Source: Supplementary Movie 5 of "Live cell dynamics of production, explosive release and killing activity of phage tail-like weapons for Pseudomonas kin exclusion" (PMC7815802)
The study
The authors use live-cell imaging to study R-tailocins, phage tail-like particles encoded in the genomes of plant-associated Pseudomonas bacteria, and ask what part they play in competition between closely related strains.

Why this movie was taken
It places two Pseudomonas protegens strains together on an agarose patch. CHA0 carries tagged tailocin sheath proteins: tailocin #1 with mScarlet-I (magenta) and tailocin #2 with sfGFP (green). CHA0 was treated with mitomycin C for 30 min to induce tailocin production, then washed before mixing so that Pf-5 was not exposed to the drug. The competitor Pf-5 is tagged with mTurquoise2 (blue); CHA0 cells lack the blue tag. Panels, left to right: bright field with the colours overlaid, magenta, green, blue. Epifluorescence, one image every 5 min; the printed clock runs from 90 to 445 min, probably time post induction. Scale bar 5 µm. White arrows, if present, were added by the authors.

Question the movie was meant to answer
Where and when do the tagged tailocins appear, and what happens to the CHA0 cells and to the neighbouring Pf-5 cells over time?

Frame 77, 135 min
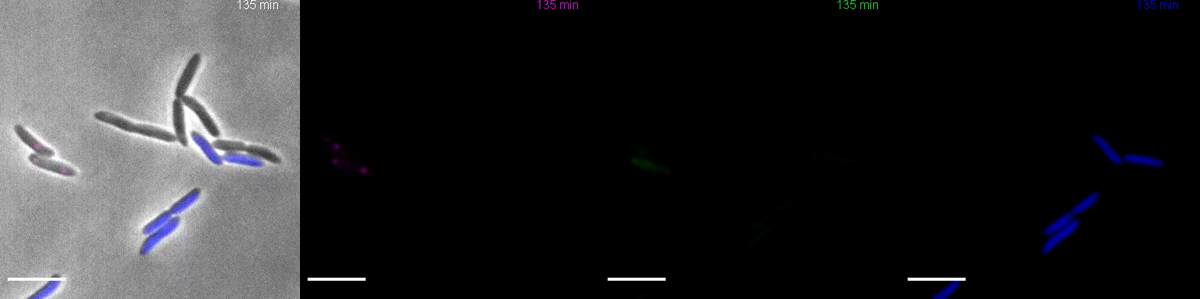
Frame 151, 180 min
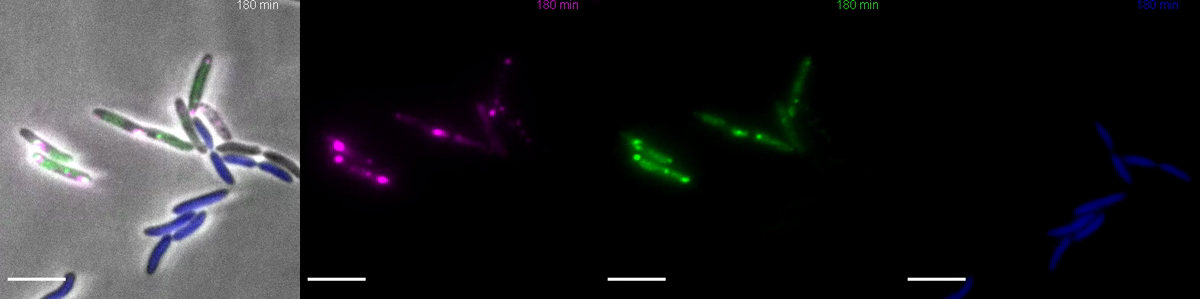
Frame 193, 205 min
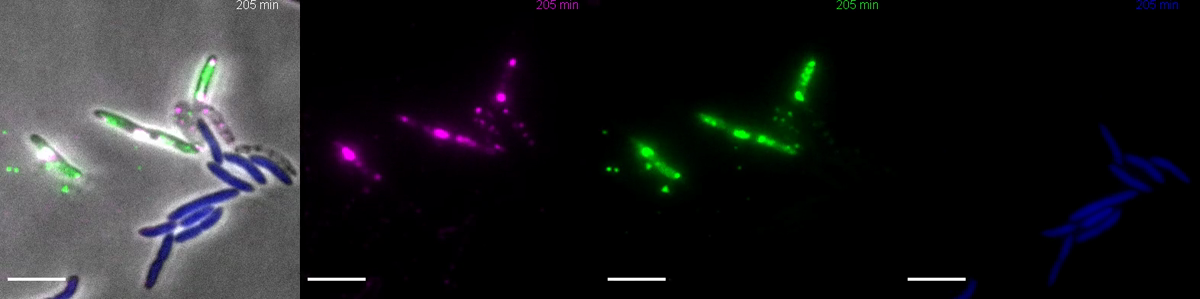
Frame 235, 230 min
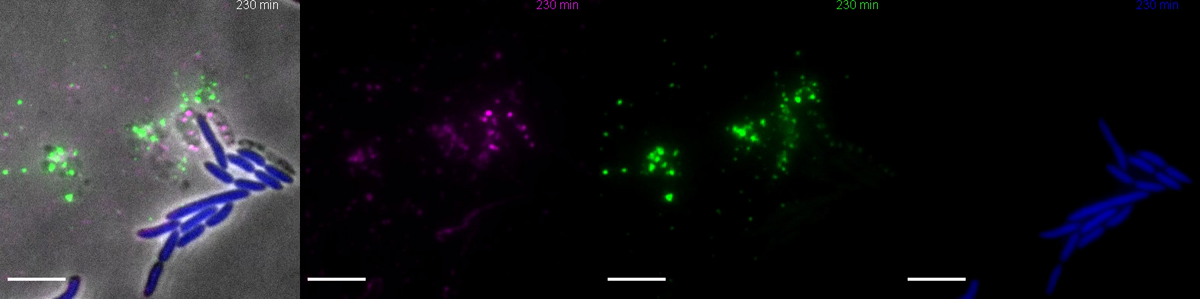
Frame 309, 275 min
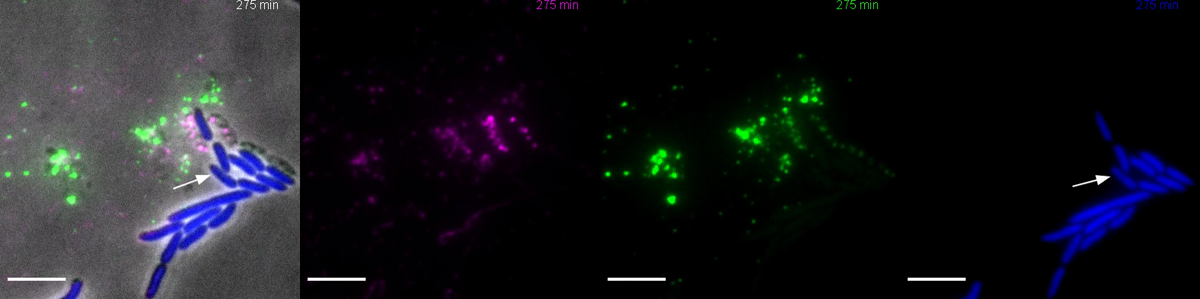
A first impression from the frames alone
The two sheaths reverse their distributions at lysis: clustered tailocin #1 disperses, cell-filling tailocin #2 ends up as bright clumps. Seen: before lysis mScarlet-I sits in a few very bright, often polar clusters, while sfGFP fills much of the cell body with smaller foci. After each burst mScarlet-I breaks into faint, far-flung specks and surface lines, while sfGFP remains as compact bright clumps close to the dead cell. In the lower sister sfGFP already looks lumpier at 200 min, as the cell shortens. Inference: the tailocin #1 clusters could be loosely packed particles that separate on dilution, while tailocin #2 sheath could bundle, aggregate, contract prematurely or stick to wall and membrane remnants. Particles from one cell would then have very different reach. The tag or the display contrast could also cause the difference.

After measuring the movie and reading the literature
Two tailocins leave bursting cells differently
In five of seven measured Pseudomonas burst regions, one tagged tailocin largely left the dead cell while more of the other stayed in clumps nearby, but two regions in another movie did not show this and the fluorescent tags may be the cause.

The decisive test, lysis of cells with the fluorescent tags swapped, cannot be run on these movies, and Movie 4 speaks against a general rule. With that said, something real is left.

A CHA0 cell making both tailocins releases them by bursting. Before that, tailocin #1 forms bright clusters and tailocin #2 fills the body with foci at the same places. In Movie 5 the corpse keeps a smaller share of #1 than of #2: 21-34% v 43-48% in the upper sister and 27-42% v 55-56% in the upright cell, whose signal is almost unsaturated; in the long rod the gap is slight. In all four bursts relatively more green gathers as new signal within 2.5 µm. Movie 1 and the pair in Movie 2 agree. Two regions in Movie 4 do not: one is opposite, one equal. That makes 5 of 7 measured regions. Movies 2 and 3 film the same pair, and at higher contrast its debris holds both colours.

The idea of greater reach is weaker. Around the sisters, 23-24% of magenta but 4% of green lies 6-12 µm away, and dimming green does not remove this. But several bursts are pooled there. The one burst isolated in time gives 0.025 for #1 and 0.043 for #2. Green specks also travel far, fewer and brighter. Most lost signal is never found again. A clean exchange of compact for loose appears only in the upright cell, and the clumps contain both sheaths.

Movie 1 gives the best hint of cause: in that one cell the magenta clusters spread evenly through the rounded cell before it ruptures. Loose crowding of tailocin #1 at the poles is my inference. Nearly as likely, the tags are responsible: sfGFP could make particles stick, and mScarlet-I shortens tailocin #1 from 158 to 102 nm and weakens killing. Exposures differ, so faint green particles may be missed.

The source paper says both tailocins speckle the medium. Fig. 4 pictures the contrast without remark; Supplementary Fig. 3 names a tailocin #1-sfGFP strain but shows no lysis of it. What is new is only the comparison and its count: a modest lead, testable with a strain the authors already have.

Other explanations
1. Tag effect (about 38%, nearly as likely). For: sfGFP is a weak dimer (established knowledge), so many copies per sheath could glue particles (inference); tagged #1 is 102 nm v 158 native and kills less, tagged #2 is 105 v 101. Against: green is partly diffuse before lysis. Needed test: lysis of swapped tags. It cannot be run; the authors own a tailocin #1-sfGFP strain but used it only for counts, and no movie of it is supplied.
2. Display, exposure, saturation or focus (about 14%). For: 300-500 ms for mScarlet-I v 100 ms for sfGFP, clipped blacks, saturation, most lost signal unrecovered; faint single green particles may be missed. Against: offset and dimming tests; the near-unsaturated upright cell agrees.
3. Overlapping bursts and particles from outside the frame (about 6% as the whole cause). For: the single-burst test gives no wider reach, and the authors cite out-of-frame cells in Movie 3. Against: the debris boxes themselves lose more #1.
4. Premature contraction or polysheath of #2 (about 2%). Against: tagged #2 has the uncontracted length, in purified particles only.

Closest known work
Nearest, opened: PMC7815802 (the source): polar foci, spheroplast, explosive release of both tailocins, and Fig. 4 pictures the contrast. What is left as new is only the comparison of the two sheaths and its count (5 of 7 regions). PMC4834629 (opened): P. aeruginosa rods round up and explode through the pyocin endolysin, releasing cytosolic protein and membrane fragments; no tagged particles. PMC10598620 (passages): review repeating centre-to-pole movement and projection, no contrast in the passages read. PMC9213528 (passages): Pf-5 LPS is the receptor of #1; bears on capture by Pf-5, not clumping. PMC5966378 (abstract only): polar complexes kept by nucleoid occlusion in E. coli; analogy only. No paper found on different dispersal of two tailocins from one cell; the search covered openly licensed titles and abstracts only.

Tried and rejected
Unmatched speck counts mixed brightness with reach, so I used radial shares with offsets and dimming. Half-signal area failed to separate the tags in the sisters because of saturation and overlap. Whole-field Movie 4 sums were useless because other cells kept producing and the scale bar saturates. A per-burst gain/loss test was added; it supports near clumps of #2 in 4 of 4 but does not support wider reach of #1 in the one isolated burst, so that claim was narrowed. Counting Movies 2 and 3 separately was rejected: same cells. Blue bleed-through rejected for the sisters' debris (almost no blue); faint green in Pf-5 predates the bursts and was not counted as bound #2. Eight literature searches plus one on sheath aggregates found no match.

